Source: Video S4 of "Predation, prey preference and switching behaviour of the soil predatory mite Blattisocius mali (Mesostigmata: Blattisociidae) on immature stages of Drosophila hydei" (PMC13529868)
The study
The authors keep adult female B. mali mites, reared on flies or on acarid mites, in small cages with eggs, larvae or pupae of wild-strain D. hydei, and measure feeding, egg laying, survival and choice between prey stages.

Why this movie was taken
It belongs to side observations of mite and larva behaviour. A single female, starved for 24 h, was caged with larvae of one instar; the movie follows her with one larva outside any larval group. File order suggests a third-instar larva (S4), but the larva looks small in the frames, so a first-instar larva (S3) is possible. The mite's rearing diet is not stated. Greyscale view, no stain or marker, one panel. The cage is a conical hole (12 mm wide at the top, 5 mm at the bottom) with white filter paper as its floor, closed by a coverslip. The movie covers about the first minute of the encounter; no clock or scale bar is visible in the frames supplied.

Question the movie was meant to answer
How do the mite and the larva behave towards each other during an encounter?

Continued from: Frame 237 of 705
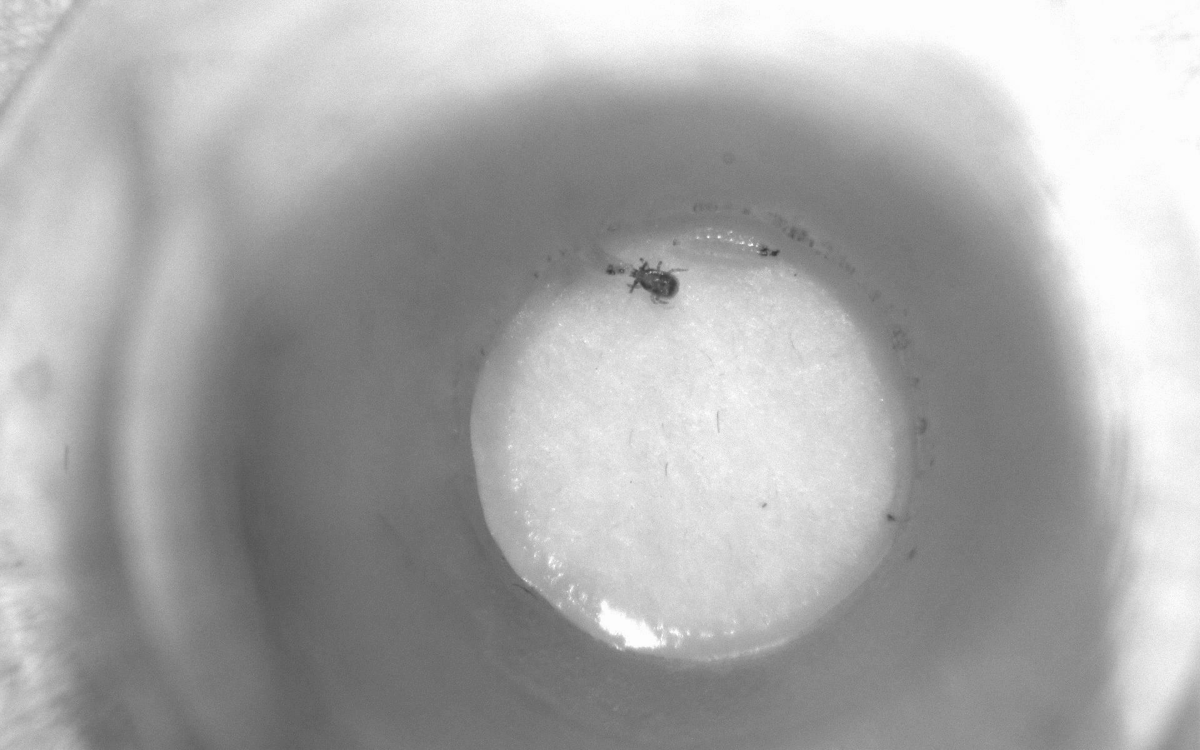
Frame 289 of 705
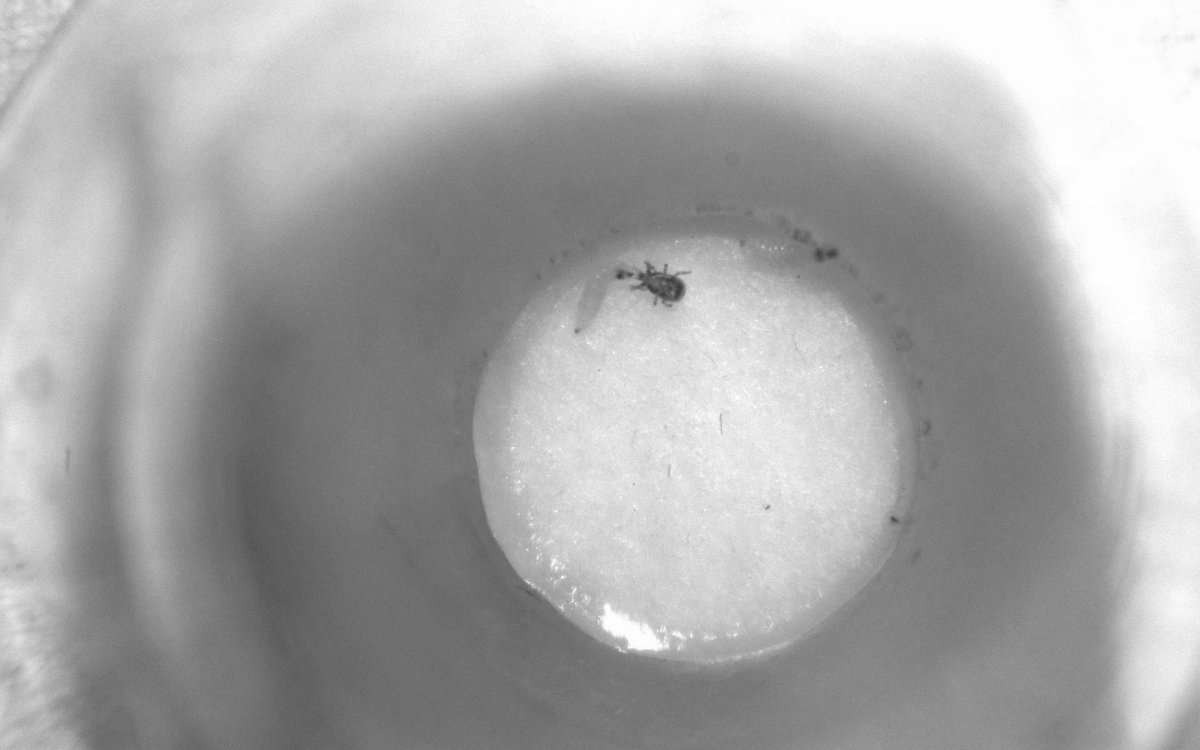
The second larva now struggles openly, bending its whole body around a head that stays at the female's front. Its translucent body, about 0.9 mm long, is first a blurred, rounded shape beside her, as if coiled or lifted off the paper. It then stretches along the wall, and its free end swings out onto the floor, all within about two seconds if the movie lasts a minute. Meanwhile its head is carried only about 0.2 mm toward her and back, and her legs stay braced. This fits body-wall muscles bending a tethered larva; in *Drosophila*, bending and rolling follow harmful stimuli (PMC3748116), though coiling here does not become a full roll. With the earlier rocking, a firm hold on the head is the best reading. Her chelicerae are not resolved, so piercing is unproven.

The free end carries only a tiny dark tip, probably the tail spiracles, whereas the end at her mouthparts has the heavy dark mouth skeleton.

The first larva moves another 0.6 mm away along the wall, unpursued.

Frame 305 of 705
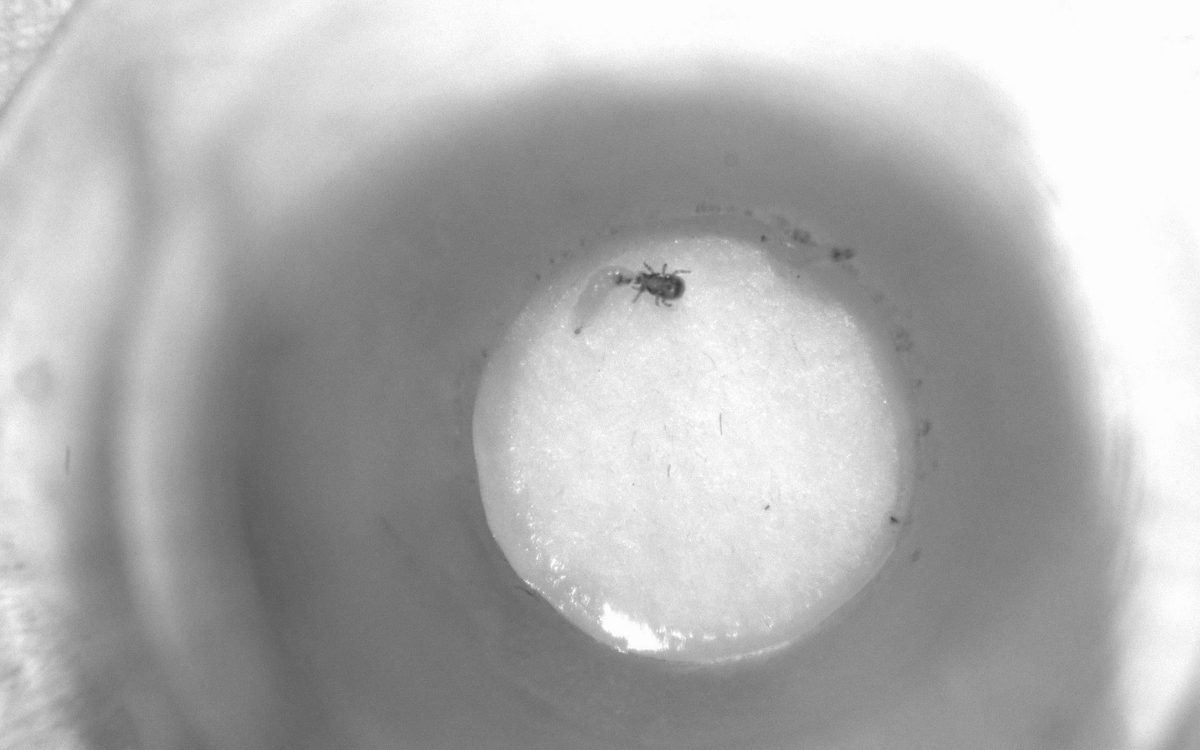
The second larva now arches between two nearly stationary ends, so the vigorous swinging has given way to bending in place. Its body changes from almost straight to a curved arc about 1 mm long that runs up to the female's front, probably as muscles shorten more along one side. Its heavy dark mouth skeleton stays against her and its small tail tip rests on the paper, perhaps as an anchor to pull from. She aligns her body with this contact and keeps her legs braced, which fits a continued hold on the head. Piercing and feeding remain unproven.

The first larva pauses, then takes one stride of about 0.2 mm away from her. Its head and a small tail spot advance close together; in *Drosophila*, crawling strides include a piston phase in which both ends move concurrently (PMC9199175). Its ends are about 1.1 mm apart, slightly less than during its earlier crawl.

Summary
The system pits a starved mite, which grips with her mouthparts and braces with her legs, against a soft larva that resists with body-wall muscle. Times assume 705 frames span about a minute. Two larvae are present. One crawls past her: it is touched by a foreleg, draws its head back briefly at about 7 s, passes by 15–20 s, casts its head up the wall at about 17 s and leaves. It covers about 3 mm by 26 s and keeps to the wall until the end.

The second larva's head is at her front throughout, probably from the first frame. From 4 to 20 s that head and her body rock together about every 3 s, by 0.2 and 0.15 mm (correlation 0.96). At 22–24 s the larva coils and swings its tail out, then arches. From about 30 s it coils over her front again. By about 38 s she has been displaced more than 1 mm from the wall onto the open floor, turned round, and still attached. Afterwards the larva arches with its tail on the paper. In the last 6 s it stretches away; its head moves about 0.25 mm and she follows by 0.1 mm.

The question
The movie answers it well for the struggle. The mite holds one larva by the head, and the larva answers with rhythmic tugging, coiling, tail swinging and arching, without freeing itself in the minute shown. Her hold is inferred from coupled movement and from her displacement with the larva, because her chelicerae are not resolved. With the other larva the encounter is mild, and she neither seizes nor pursues it. The movie does not show the first contact, whether cuticle was pierced, or the outcome. At the end a narrow gap lies between her body and the larva's dark mouth skeleton; extended chelicerae could bridge it, but the hold may be failing.

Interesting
The held larva is 0.9–1.1 mm long and the passing one 1.1–1.3 mm, about twice her length. Larvae in the companion movie preceding this one in file order are only about 0.7 mm. This favours the later movie, S4, whose legend says the larva eventually detached the mite, although 1.3 mm is small for a third instar. Mouth hooks and spiracles seen at higher magnification would settle the instar.

The female ignores a larva within reach of her legs. Holding prey may suppress further attack, leaving neighbours safe for a while. This is a guess; pairing free and occupied females with a passing larva would test it.

Gripping the head might hinder the mouth hooks a larva uses as an anchor, or might simply reflect a head-first meeting. Scoring attack sites over many encounters would tell. No delay between larva and mite is resolved in the rocking, so which animal drives it is open; faster recording could show it. The displacement during coiling suggests that the larva can move its attacker, though her own backing may contribute.

